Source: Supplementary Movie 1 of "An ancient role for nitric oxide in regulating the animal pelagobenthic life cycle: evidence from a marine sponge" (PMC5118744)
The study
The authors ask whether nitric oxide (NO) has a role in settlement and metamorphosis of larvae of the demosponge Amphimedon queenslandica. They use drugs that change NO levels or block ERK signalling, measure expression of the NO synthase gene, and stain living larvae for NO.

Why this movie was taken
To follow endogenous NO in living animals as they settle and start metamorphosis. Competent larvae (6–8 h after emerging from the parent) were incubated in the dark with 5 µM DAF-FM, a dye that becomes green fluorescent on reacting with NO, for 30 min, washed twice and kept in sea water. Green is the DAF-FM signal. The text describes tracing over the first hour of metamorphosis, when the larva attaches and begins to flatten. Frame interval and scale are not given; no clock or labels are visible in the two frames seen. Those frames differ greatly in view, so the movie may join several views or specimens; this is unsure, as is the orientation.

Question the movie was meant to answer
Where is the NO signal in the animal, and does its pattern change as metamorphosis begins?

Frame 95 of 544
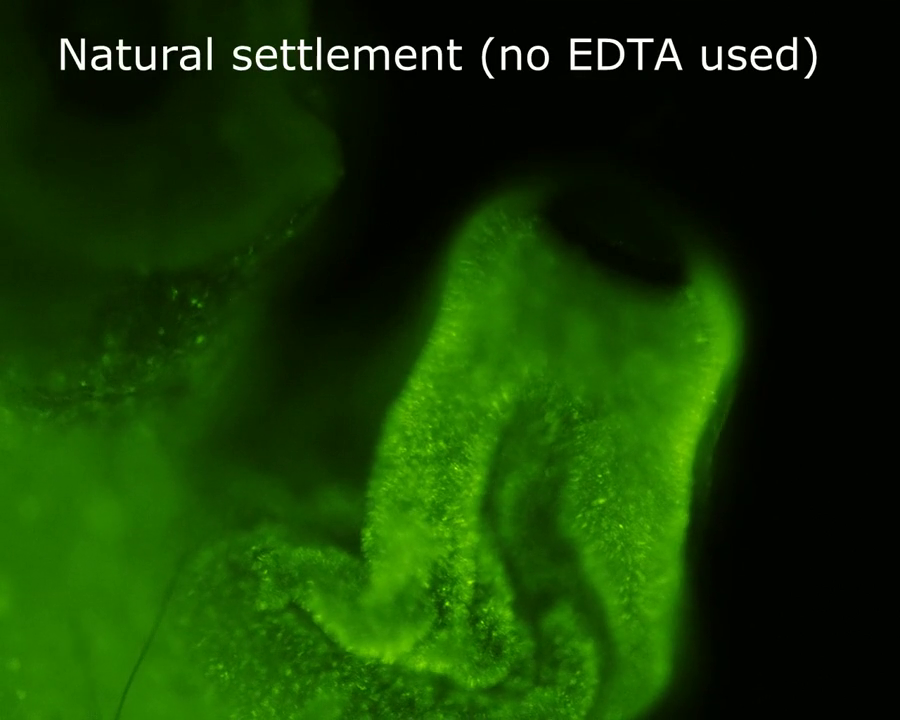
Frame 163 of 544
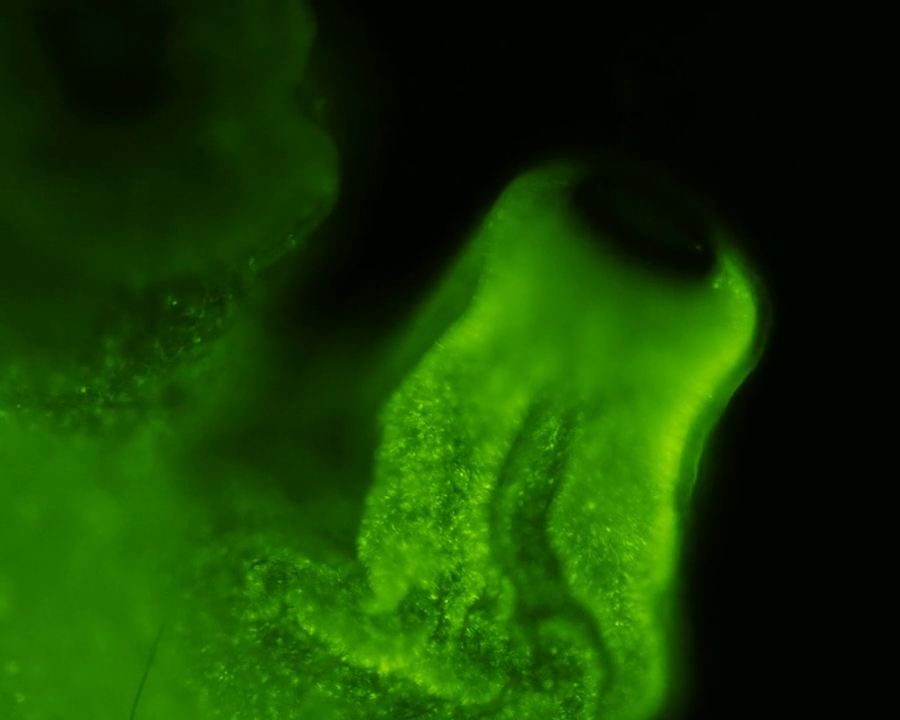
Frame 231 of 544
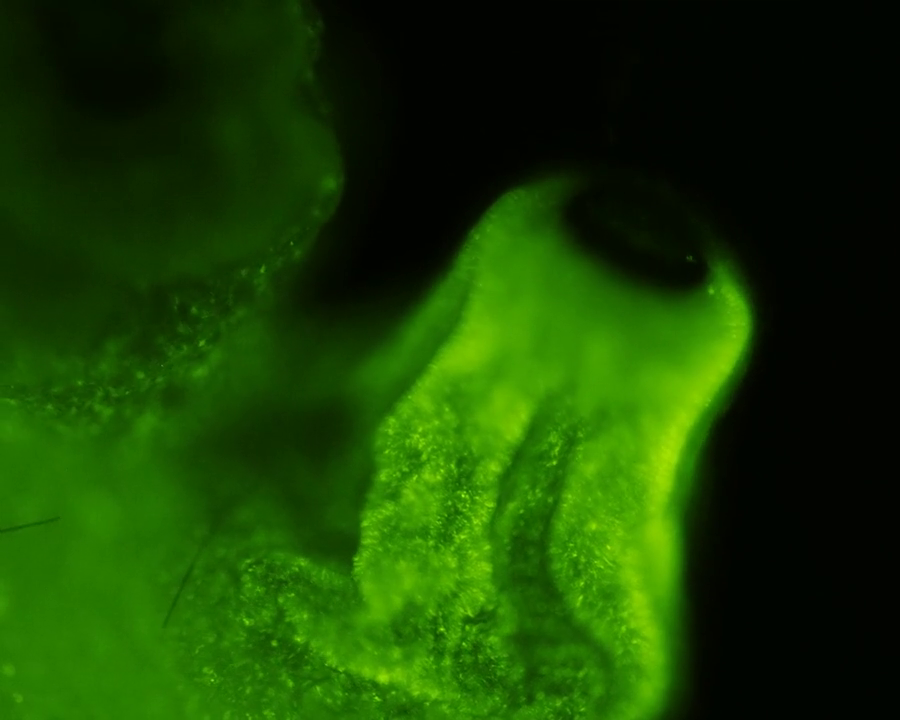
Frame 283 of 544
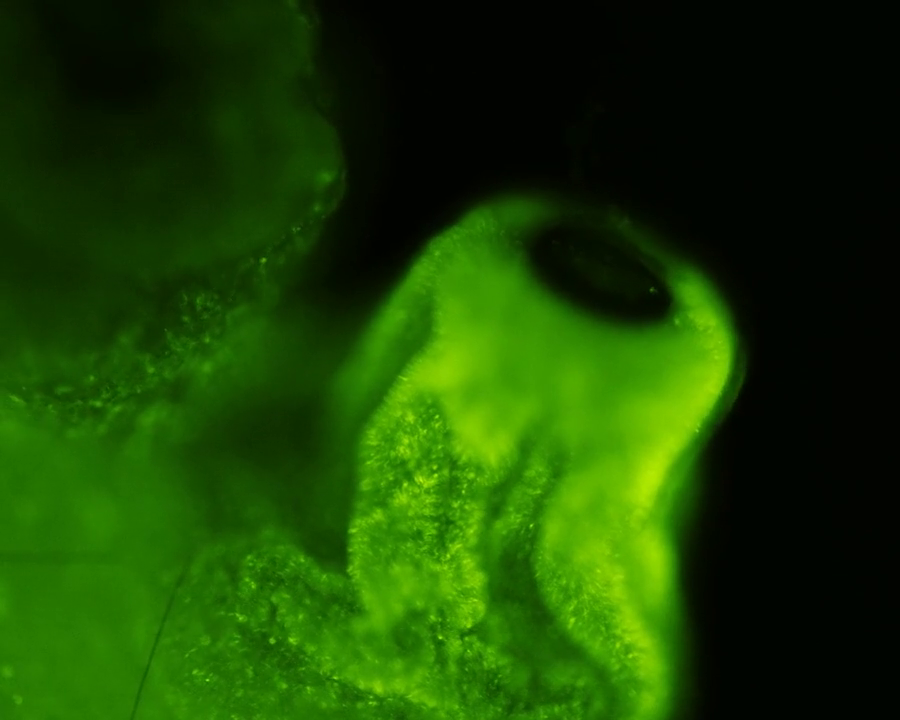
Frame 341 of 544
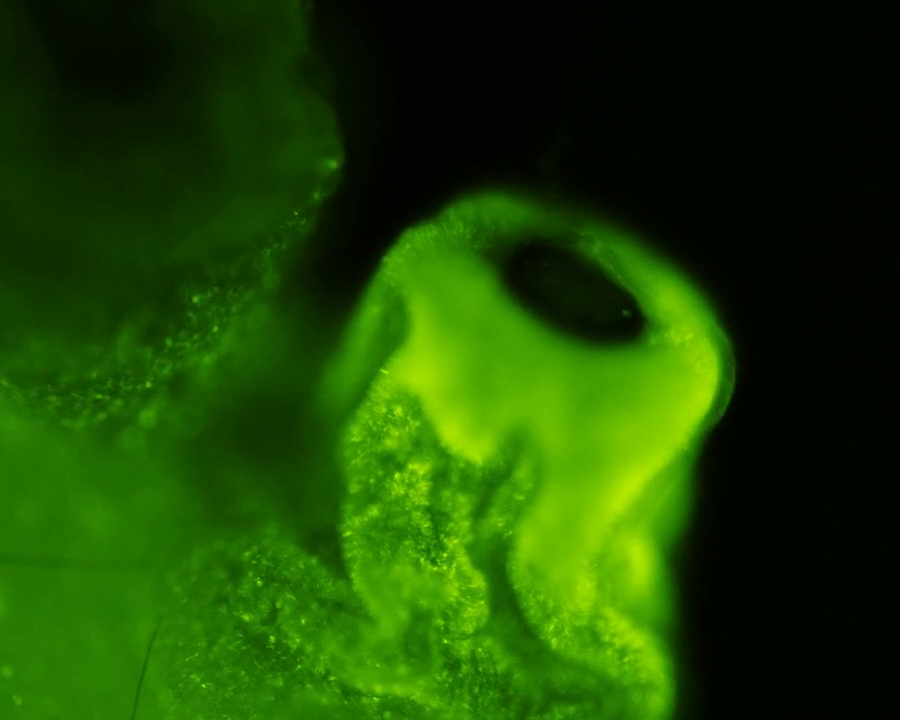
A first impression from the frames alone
Diffuse DAF-FM signal rises in posterior tissue while the anterior flank stays level, reversing the anterior-posterior balance. Seen: the smooth region below the pigment ring starts dimmer than the punctate flank and becomes clearly brighter by about frame 400. The neighbouring sheet shows no comparable rise, so a general exposure change is unlikely. Brightening continues over 163-231, when the body hardly deforms. Known: reacted DAF-FM does not revert, so a rise can record continuing NO. Inference: NO may accumulate later in posterior or inner tissue. Equally, labelled tissue may stack in depth as the pole tips, and the gain levelling off when tipping slows favours that.

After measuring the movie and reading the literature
Nitric oxide dye brightens unevenly in settling sponge
In one filmed sponge larva, the nitric-oxide dye signal rises about one and a half times in the rear and nearly as much on the right side while much of the left front side stays almost level, but without control larvae this cannot be told apart from tissue bulging towards the lens or dye turned on by light.

First, the limits. This is one larva in one movie with non-linear grey levels. No scavenger, NOS-inhibitor, unstained, volume-dye or depth control exists, so the cause of any brightening is untested.

What is seen. The larva is fixed by its anterior end low in the frame, with the posterior pole and its dark pigment ring pointing up and right. Of 79 tracked patches, none dims between frames 115 and 403. In the posterior 23 of 25 rise at least 1.3-fold, in the right anterior 13 of 18, in the left anterior only 13 of 36. A posterior region followed as material goes from 113.5 to 185.5 grey levels with projected area almost unchanged. In the quiet window 163-231 it gains 19.6 levels, the left flank 5.5, the sheet none. Exposure and saturation do not explain this.

The first reader was partly right. There is a posterior-to-anterior gradient (rho -0.65), but also a lateral one. The right flank rises strongly and the posterior never overtakes it; the reversal holds only against the left flank. Left patches near the furrow rise too. The rise starts near frame 97, not 31.

What causes it is open. In-plane crowding fails: in 163-229 length and area barely change while the mean rises 15%. Frames 28-50, the strongest shortening, add only 4-12% in central and left posterior patches; the mean stops rising after frame 409 at nearly unchanged motion, although summed light creeps up as area grows. Bulging or tilting toward the lens remains possible. Over the whole period, patches that blur gain more (rho -0.46), which suits it; in the quiet window they do not (rho 0.02), which does not. I put depth geometry at about 40%, later NO at 25%, and light- or ester-driven dye conversion at 22%. Blue-light ROS acting on DAF is an acknowledged confounder.

The paper states 'no changes in the overall pattern of NO' and shows one DAF-FM still, Fig. 5I. Its own movie does change in regional intensity. That is a caution about the sentence, not evidence that NO moved. The nearest opened result of this kind is Ciona, where NO shifts tailward across staged animals. I found no report of this regional rise in a sponge; one relevant sponge paper, Song et al. 2021, could not be read. What remains new is a measurement in one larva.

The deciding experiment is several larvae with a second, NO-insensitive dye imaged in depth, with and without NOS inhibitor, at two light doses.

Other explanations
(a) Later NO accumulation in posterior, right or underlying tissue, about 25%. For: posterior-to-anterior gradient (rho -0.65, and -0.52 in the quiet window), lag behind the main retraction, rise in summed light; AqNOS is expressed in epithelium, subepithelial layer and inner cell mass. Against: 13 of 18 right anterior patches also rise >=1.3x; no NO-specificity control was imaged.
(b) NO-independent dye conversion (light/ROS, or continued ester cleavage), about 22%. For: slow steady rise in every kept patch (79 of 79 at >=1.0); blue-light ROS acting on DAF is an acknowledged confounder. Against: 16 of 36 left patches stay at <=1.2x in the same light, and the mean stops rising at about frame 409 - unless dye load differs or runs out.
(c) Display tone curve exaggerating the difference, about 5% as main cause: dim patches gain more. Against: green is compressed at the top, which understates gains in bright tissue, and the posterior overtakes the left flank, which compression alone cannot do.
(d) Exposure or lamp, under 3% for frames 115-403: sheet 122.6 -> 124.7, black corner 4-5. After about frame 409 the sheet rises 123 -> 129, so late frames are less safe.
(e) Focus alone or haze, about 3%: refocusing near frame 97 triples contrast in one patch with little change in its mean; left-flank dark level stays 119-123 beside bright tissue.
(f) Fading penumbra of the pigment ring, about 2%: may inflate the patches nearest the ring (1.87-1.97x), not those far from it.

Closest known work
Nearest: PMC5118744 (source, opened): same movie and dye; states no change of pattern. Left as new: only the measured uneven brightening in this one larva. 
Nearest in kind: PMC8999111 (Ciona, opened): NOS/NO, partly by DAF-FM-DA, moves from anterior sensory structures toward the tail as development and metamorphosis proceed. Same: late posterior signal. Differs: phylum, tissue, staged specimens. 
PMC3760835 (Herdmania, opened, passages): NO activates metamorphosis; recounts NO with active caspase-3 at Ciona's tail tip; no DAF time course in the passages read. 
PMC9917029 (mouse neurons, opened): linear DAF-FM rise of 11.9% in 5 min, so a steady dye rise is ordinary. 
PMC11504005 (skin cells, opened): blue light raises DAF-FM signal; ROS confound acknowledged. 
PMC10742054 (zebrafish, opened): c-PTIO weakens but does not abolish DAF-FM DA staining. 
PMC9957169 (Mytilus, opened, passages), PMC13713027 and PMC4021757 (Amphimedon, opened, passages): no spatial NO time course in the passages read. PMC4782300 was opened with no match. Song et al. 2021 (cited) was not found by search and remains unread.

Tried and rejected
Exposure drift; saturation. In-plane compaction: over 163-231 the median area factor is 0.996 and median intensity ratio 1.086; log-log correlation +0.19 where compaction predicts negative. Brightening tied to deformation speed. Focus as sole cause. Blur as a predictor gave mixed results: rho -0.03 (9 patches), -0.46 (79 patches, whole period) and 0.02 (quiet window). My first wording, 'posterior plus right against left, not anterior-posterior', was too strong: a check shows an axial gradient and a lateral one. An early fixed-window dip (frames 35-55) was the dark ring crossing the window and vanished on tracking. Ring aspect ratio as a tilt measure failed: many frames missed, threshold-dependent.

